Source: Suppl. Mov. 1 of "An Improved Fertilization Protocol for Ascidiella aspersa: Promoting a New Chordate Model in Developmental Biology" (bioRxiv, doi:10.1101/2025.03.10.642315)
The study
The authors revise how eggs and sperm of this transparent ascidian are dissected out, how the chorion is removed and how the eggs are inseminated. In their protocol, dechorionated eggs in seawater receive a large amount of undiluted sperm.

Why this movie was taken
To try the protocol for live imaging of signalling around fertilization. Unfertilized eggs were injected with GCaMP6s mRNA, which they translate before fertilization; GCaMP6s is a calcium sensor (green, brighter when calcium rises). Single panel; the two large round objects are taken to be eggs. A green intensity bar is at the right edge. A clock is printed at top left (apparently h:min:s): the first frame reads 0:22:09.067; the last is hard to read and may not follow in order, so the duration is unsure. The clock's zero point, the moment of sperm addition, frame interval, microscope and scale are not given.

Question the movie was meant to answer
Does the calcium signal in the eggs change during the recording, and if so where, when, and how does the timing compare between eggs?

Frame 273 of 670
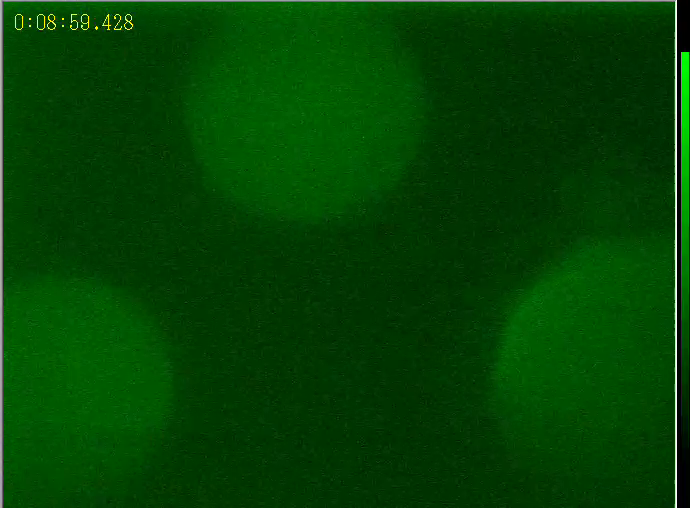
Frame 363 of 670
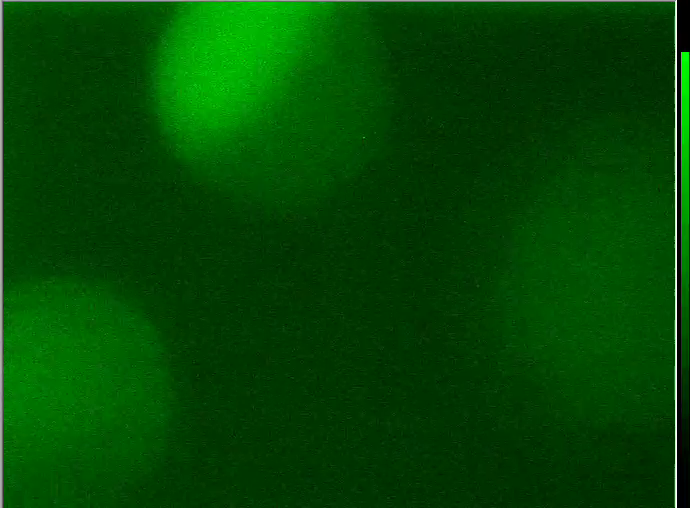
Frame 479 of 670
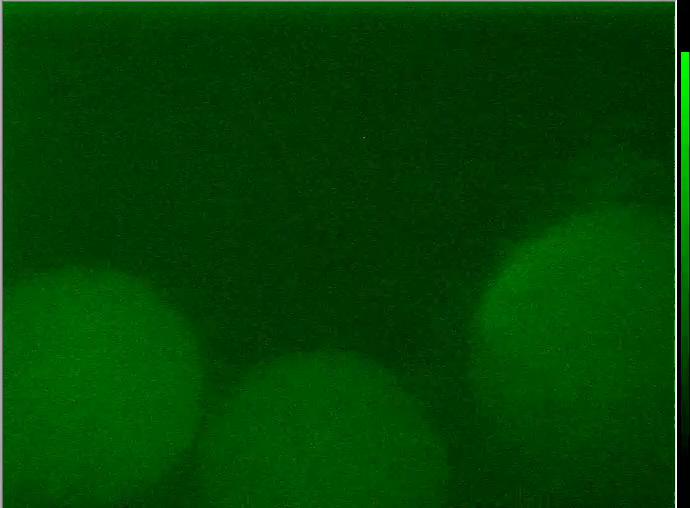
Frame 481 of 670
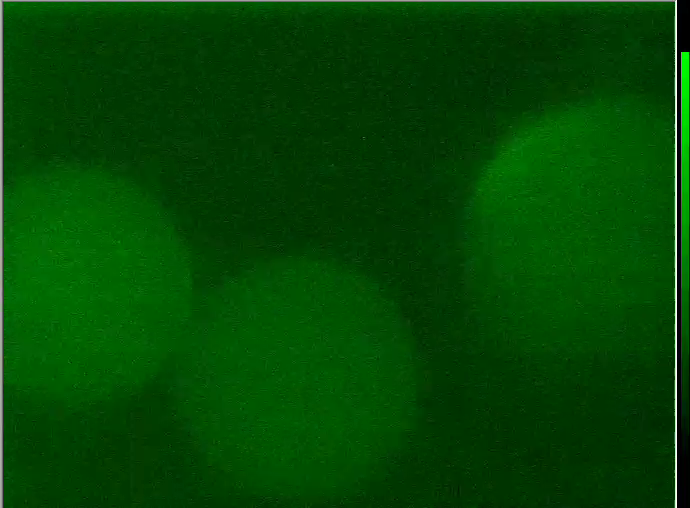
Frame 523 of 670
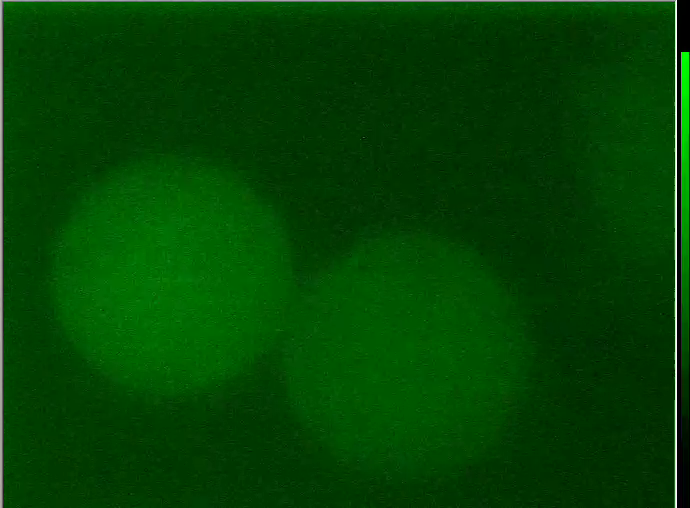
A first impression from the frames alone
Calcium releases come in long-short pairs with a nearly fixed gap inside each pair. In the kymograph the second egg's releases alternate between broad and narrow bands (around frames 287/303, 323/341 and 367/381). The noted peak times give late within-pair gaps near 30 s (12:14/12:43, 13:46/14:16, 15:09/15:38), while the gaps between pairs stay near 55-65 s. The alternation is imperfect near 9:29-10:48, where gaps are almost equal. Both oscillating eggs show it, so it is not one cell's quirk. It could be alternation from incomplete store refilling (inference), in which a large release leaves the endoplasmic reticulum able to support only a small one. A simple relaxation oscillator would not give two intervals. The background mentions no pairing.

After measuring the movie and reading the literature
Long-short calcium pairs start on opposite sides
In both flashing sea-squirt eggs of one movie, calcium flashes form long-then-short pairs about half a minute apart for several minutes, and the short flash starts in the half of the egg away from where the long one started.

What could not be tested comes first. The paper has one movie, egg rolling and depth are not recorded, and nothing reports store level. Pairing is also a phase, not the whole recording: it covers 20 of 34 releases. Pooled intervals do not demand two classes, and whole-run order tests are significant in one egg but not the other.

Within that phase the first reader's pattern is real. Two eggs oscillate while a left-hand egg and the visible part of a right-hand egg stay flat. After tracking both eggs and reading the printed clock, I count six successive pairs in one egg and four in the other. Releases within a pair are about 31 s apart, and pairs are about 50 s apart. The second release is narrower in 10 of 10 pairs and lower in 10 of 10, with no overlap of widths within an egg. Centre discs agree, so drift and edge clipping are not the cause.

The explanation needs changing. A store refilled only partly everywhere should give a weaker second release everywhere. Instead the pair is organised in space. The first wave stays lit longest near where it rose, 17-28 s against 10-15 s on the far side. The second rises in the other half, more than 90 degrees from the first, in 10 of 10 pairs, or 8 of 10 without correcting for the fading tail. Its size relative to the first grows with angle from the lingering site, from a median of 0.54 to 1.08. So it is small for the whole egg mainly because it returns weakly to the side that stayed lit.

One result narrows this. First waves of the next pair also start away from the previous lingering site, in 8 of 8, though less exactly. Starting away is therefore a general tendency and does not explain the pairing.

I infer that the side lit longest recovers last. Local store depletion and receptor inactivation would look alike, so part of the first reader's idea survives. Two pacemakers on opposite sides, perhaps from two sperm, remain a serious rival; the authors report no polyspermy, but these eggs were not followed to cleavage here.

The source text, its supplement and all four figures neither plot nor mention oscillations or pairs. The nearest paper opened says only that ascidian eggs oscillate. Paired waves from opposite sides are what is left as new, but classic ascidian wave papers were out of reach. A store sensor, optical sections, a surface mark and sperm-nucleus counts would decide.

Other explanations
1. Whole-egg incomplete store refilling (first reader), about 12%. For: width follows the preceding gap (r=0.64 in B, 0.35 in A). Against: peak does not (r=0.00, 0.07); second release is at least 0.88 of the first on the far side in 8 of 9 pairs. Local depletion is not excluded.
2. Two pacemakers on opposite sides, from two sperm or sperm site plus contraction pole (the latter recalled, unread), about 28%. For: second waves rise opposite in 10 of 10 pairs; undiluted sperm on naked eggs; 2.8% of embryos in the Fig. 3C panel f class look abnormal. Against: authors state no polyspermy; successive first waves have no fixed image direction, though rolling could hide one; a second pacemaker alone does not explain the weak return at the first site. Compatible with explanation above.
3. Chance order in an irregular oscillator, about 4%. For: the non-significant whole-run tests in A and post hoc pairing. Against: 10 of 10 narrower seconds with no width overlap within either egg.
4. Artefact (focus, drift, clipping, clock, lamp), about 1%: tracked traces, centre discs, flat neighbours.

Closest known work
Nearest opened: PMC4227238, a review stating that fertilized ascidian eggs have multiple calcium oscillations. Same: repeated releases. Left as new relative to it: long-short pairs and opposite starting sides; the passages I read mention neither.
PMC10866705 (opened): ascidian oocytes; calcium used as a fertilization marker in the passages read; cites the calcium contraction wave from the sperm entry point.
PMC10779150 (opened): mouse eggs, sperm number and oscillation interval (minutes); no pairing in passages read.
PMC9265791, PMC8849226 (opened): ascidian fertilization reviews; no keyword match for oscillation or pacemaker.
PMC10655868 (not opened, abstract): biphasic C. elegans fertilization wave, one response rather than a train of pairs.
PMC3563653 (not opened, abstract): modelled cardiac calcium alternans and channel refractoriness; same kind of idea, different cell and channel, externally paced.
Classic ascidian wave and pacemaker papers were not reachable; they are leads from memory and could contain this.

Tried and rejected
Two classes in pooled intervals: not supported.
Peak height following preceding gap: no correlation.
Opposite start as a feature unique to second waves: rejected, next-pair first waves also start away from the last lingering site, 8 of 8.
Fading-tail subtraction as sole cause of the opposite start: rejected, but effect falls from 10 of 10 to 8 of 10 without it.
In A alone the rise-to-rise test is not significant (4 of 4 beyond 90 degrees, p=0.065).
Over 15 events including triplets, 13 of 15 start away from the lingering site; A 3:33 (7 degrees) and B 15:38 (75) do not.
Fixed origin in the image: not found; rolling unmeasured.
Edge clipping: fully visible pairs at B 8:05 and 13:46 show the pattern; in B's last pair the second has 46% of the egg visible.
First decoded frames (clock 22:09) are a repeated still image, not part of the series.

